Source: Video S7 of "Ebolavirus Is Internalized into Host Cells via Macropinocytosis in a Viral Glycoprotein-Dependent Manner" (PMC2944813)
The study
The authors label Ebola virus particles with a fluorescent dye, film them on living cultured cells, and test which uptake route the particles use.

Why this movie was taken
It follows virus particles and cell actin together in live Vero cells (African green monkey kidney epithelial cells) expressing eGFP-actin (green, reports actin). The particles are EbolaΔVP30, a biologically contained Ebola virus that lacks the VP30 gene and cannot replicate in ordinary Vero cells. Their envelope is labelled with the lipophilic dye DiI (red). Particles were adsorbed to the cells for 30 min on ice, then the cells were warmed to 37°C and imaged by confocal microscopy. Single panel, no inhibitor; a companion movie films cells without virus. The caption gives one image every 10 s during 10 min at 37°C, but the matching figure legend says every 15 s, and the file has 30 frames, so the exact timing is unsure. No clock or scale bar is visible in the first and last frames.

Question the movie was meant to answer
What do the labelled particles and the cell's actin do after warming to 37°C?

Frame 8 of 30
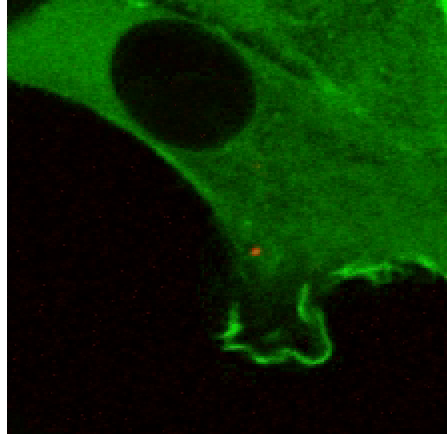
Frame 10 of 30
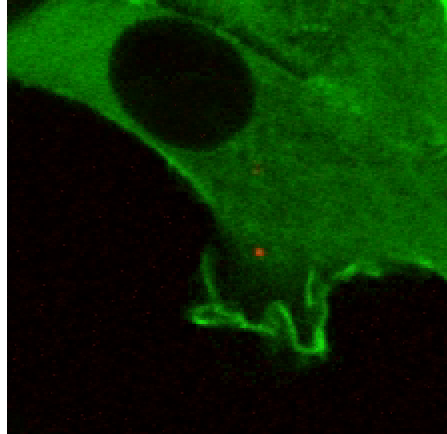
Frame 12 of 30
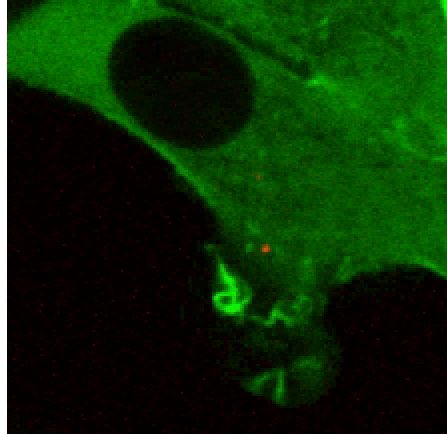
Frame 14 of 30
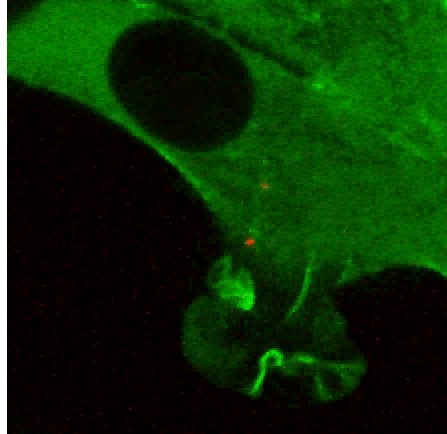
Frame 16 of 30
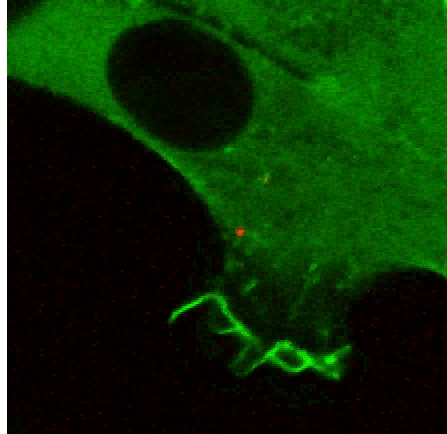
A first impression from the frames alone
Both DiI spots start larger movements at about the same time, after a lag, as the protrusion surges outward. Frames: the main particle only creeps until frame 13, then makes a large step and travels to the nucleus by frame 24. The second spot holds nearly the same place in frames 8-11, then makes successive steps away from the nucleus in frames 12-14. New rimless lobes burst past the old actin wall in frames 11-14. Established: ice depolymerises many microtubules, and rewarming lets them regrow over minutes. Inference: the lag may be the time needed to rebuild tracks, not the time needed for uptake, so particle movement after cold binding could misreport entry kinetics. Coincidence is possible with only two spots, and the second is faint.

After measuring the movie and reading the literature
One Ebola particle pauses, then heads inward
In one rewarmed cell, one of two Ebola-labelled spots creeps for about three minutes and then runs to the nucleus; the second spot's matching start is not secure, and a few particles in sister movies start at different times, so a shared delay set by the ice step is not supported.

First, what could not be tested: the proposed cause needs a microtubule marker, nocodazole, or unchilled particles filmed from time zero. None exists in these files. Uptake itself is not shown in this movie either.

A virus taken in by macropinocytosis is swept up by ruffling membrane and then carried inward. The first reader saw both red spots start together as the protrusion surged, and suggested that ice had removed the cell's transport tracks.

One of the two spots has a secure onset. The main particle creeps at about 1.9 px per frame for 13 frames, no closer to the nucleus, then travels 102 px net to the nuclear edge by frame 24. Drift is under half a pixel. Fig. 6H puts frames 15 s apart, so the run begins near 3 min.

The second spot is faint and looks split in frame 9 while supposedly holding still, and its signal-to-noise triples as it 'starts'. It does drift about 20 px in frames 11-14, but away from the nucleus and two frames earlier than the main run. No onset was detected (p = 0.21). The test would find a sixfold rise, like the main spot's, 95% of the time, but a twofold rise only 35%. A modest onset therefore remains possible.

The protrusion surge is real: its area grows by about half between frames 10 and 15, then collapses. It leads the jump by two to three frames. An earlier advance had no run, and most of the inward travel happens during retraction.

If lost tracks imposed a common lag, particles under the same ice protocol should wake together. Sister movies give a small, mixed sample. Pauses do recur, which speaks for a lag of some kind: one S5 particle waits about 14 intervals (p = 0.001) and one S1 particle changes at about the fourth (p = 0.014). But another S5 particle moves about 64 px in the first five intervals while the field hardly shifts. So 0 of 2 comparable movies show a common start. Part of the late S5 run may be shared cell or stage movement, and S4 and S6 cannot judge the point. The authors' chilling control shows equal uptake, but only at 2 h.

The ordinary reading fits best: each particle dwells for its own time, then is carried inward. A slow phase at the membrane and faster motion inside are published for another virus in Vero cells, and rabies virus motility there depends on microtubules. That the same machinery acts here is inferred.

The residue is small. The paper's stills stop at 60 s and its text says particles migrate 'immediately'; this particle waits.

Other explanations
1. Transport tracks lost on ice must regrow, giving a common lag: about 10%. The needed tests (tubulin marker, nocodazole, unchilled particles filmed from time zero) were not run and cannot be run on these files. For: cold depolymerises many microtubules (established knowledge); the pauses in S7, S5 and S1 are minutes long. Against: an S5 particle moves from frame 1 and onsets differ (about 80 s in S1, 280 s in S5 at the stated 20 s interval, 180 s here). Fig. S1 shows equal uptake for ice, room temperature and 37C, but only after 2 h, so it does not test a lag of minutes. The delay between warming and frame 1 is unknown.
2. The surge of the protrusion drives or releases the particle: about 12%. For: the surge leads the jump by 2-3 frames and a bright actin clump sits beside the particle in frames 12-14. Against: the earlier advance had no run, and most of the run occurs as the protrusion shrinks. One event cannot decide.
3. Focus or stage change: about 5% for the main spot (drift at most 0.4 px, brightness steady except frames 17 and 20); a serious possibility for the second spot's apparent hold.
4. Slow temperature recovery of the dish: about 3%. Against: ruffling is already active in the first frames shown.

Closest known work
Nearest: PMC6362069 (passages opened), porcine epidemic diarrhoea virus in live Vero cells: restricted slow motion at the membrane (0.03-0.05 um/s), slow-fast-slow motion along tagged microtubules, some return movements; 51 of 60 particles. Same: slow edge phase, then faster inward travel. Differs: other virus, microtubules imaged, many particles. PMC4493577 (passages opened), rabies virus in Vero cells: nocodazole leaves most particles almost static; differs in virus and uptake route. PMC2940741 (passages opened): Ebola macropinocytosis with actin; no microtubule lag in the passages returned. PMC7413472 and PMC4807365 seen only as search results. What is left as new: only that an Ebola particle in this film shows the same pattern, and that the published still series stops before it. Three searches for a cold-step transport lag found no direct study, a limited search.

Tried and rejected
Shared onset of the two spots: unproven (p = 0.21), with low power stated. Drift and repeats in S7: rejected. Surge as trigger: one event, loose timing. My first S5 linking was partly unsafe: stage or cell motion is present, and the drift estimate used moving spots. Rechecked: the two bright reference spots disagree by up to 16 px, and after frame 15 a third spot moves about 38 px in the same period as the late S5 run, so shared movement may explain part of that run. A strict nearest-neighbour follow lost the early S5 mover (3 of 24 frames, locking onto a faint fixed residue), but direct peak lists and raw frames 1-6 show it moving. S5 (363,232) and (646,314) gave no significant onset (p = 0.11, 0.51). Two S1 seeds settled on the same spot; four other S1 spots stayed nearly still. I dropped the earlier use of S4 as evidence of scatter because a neighbouring spot makes its first links ambiguous.

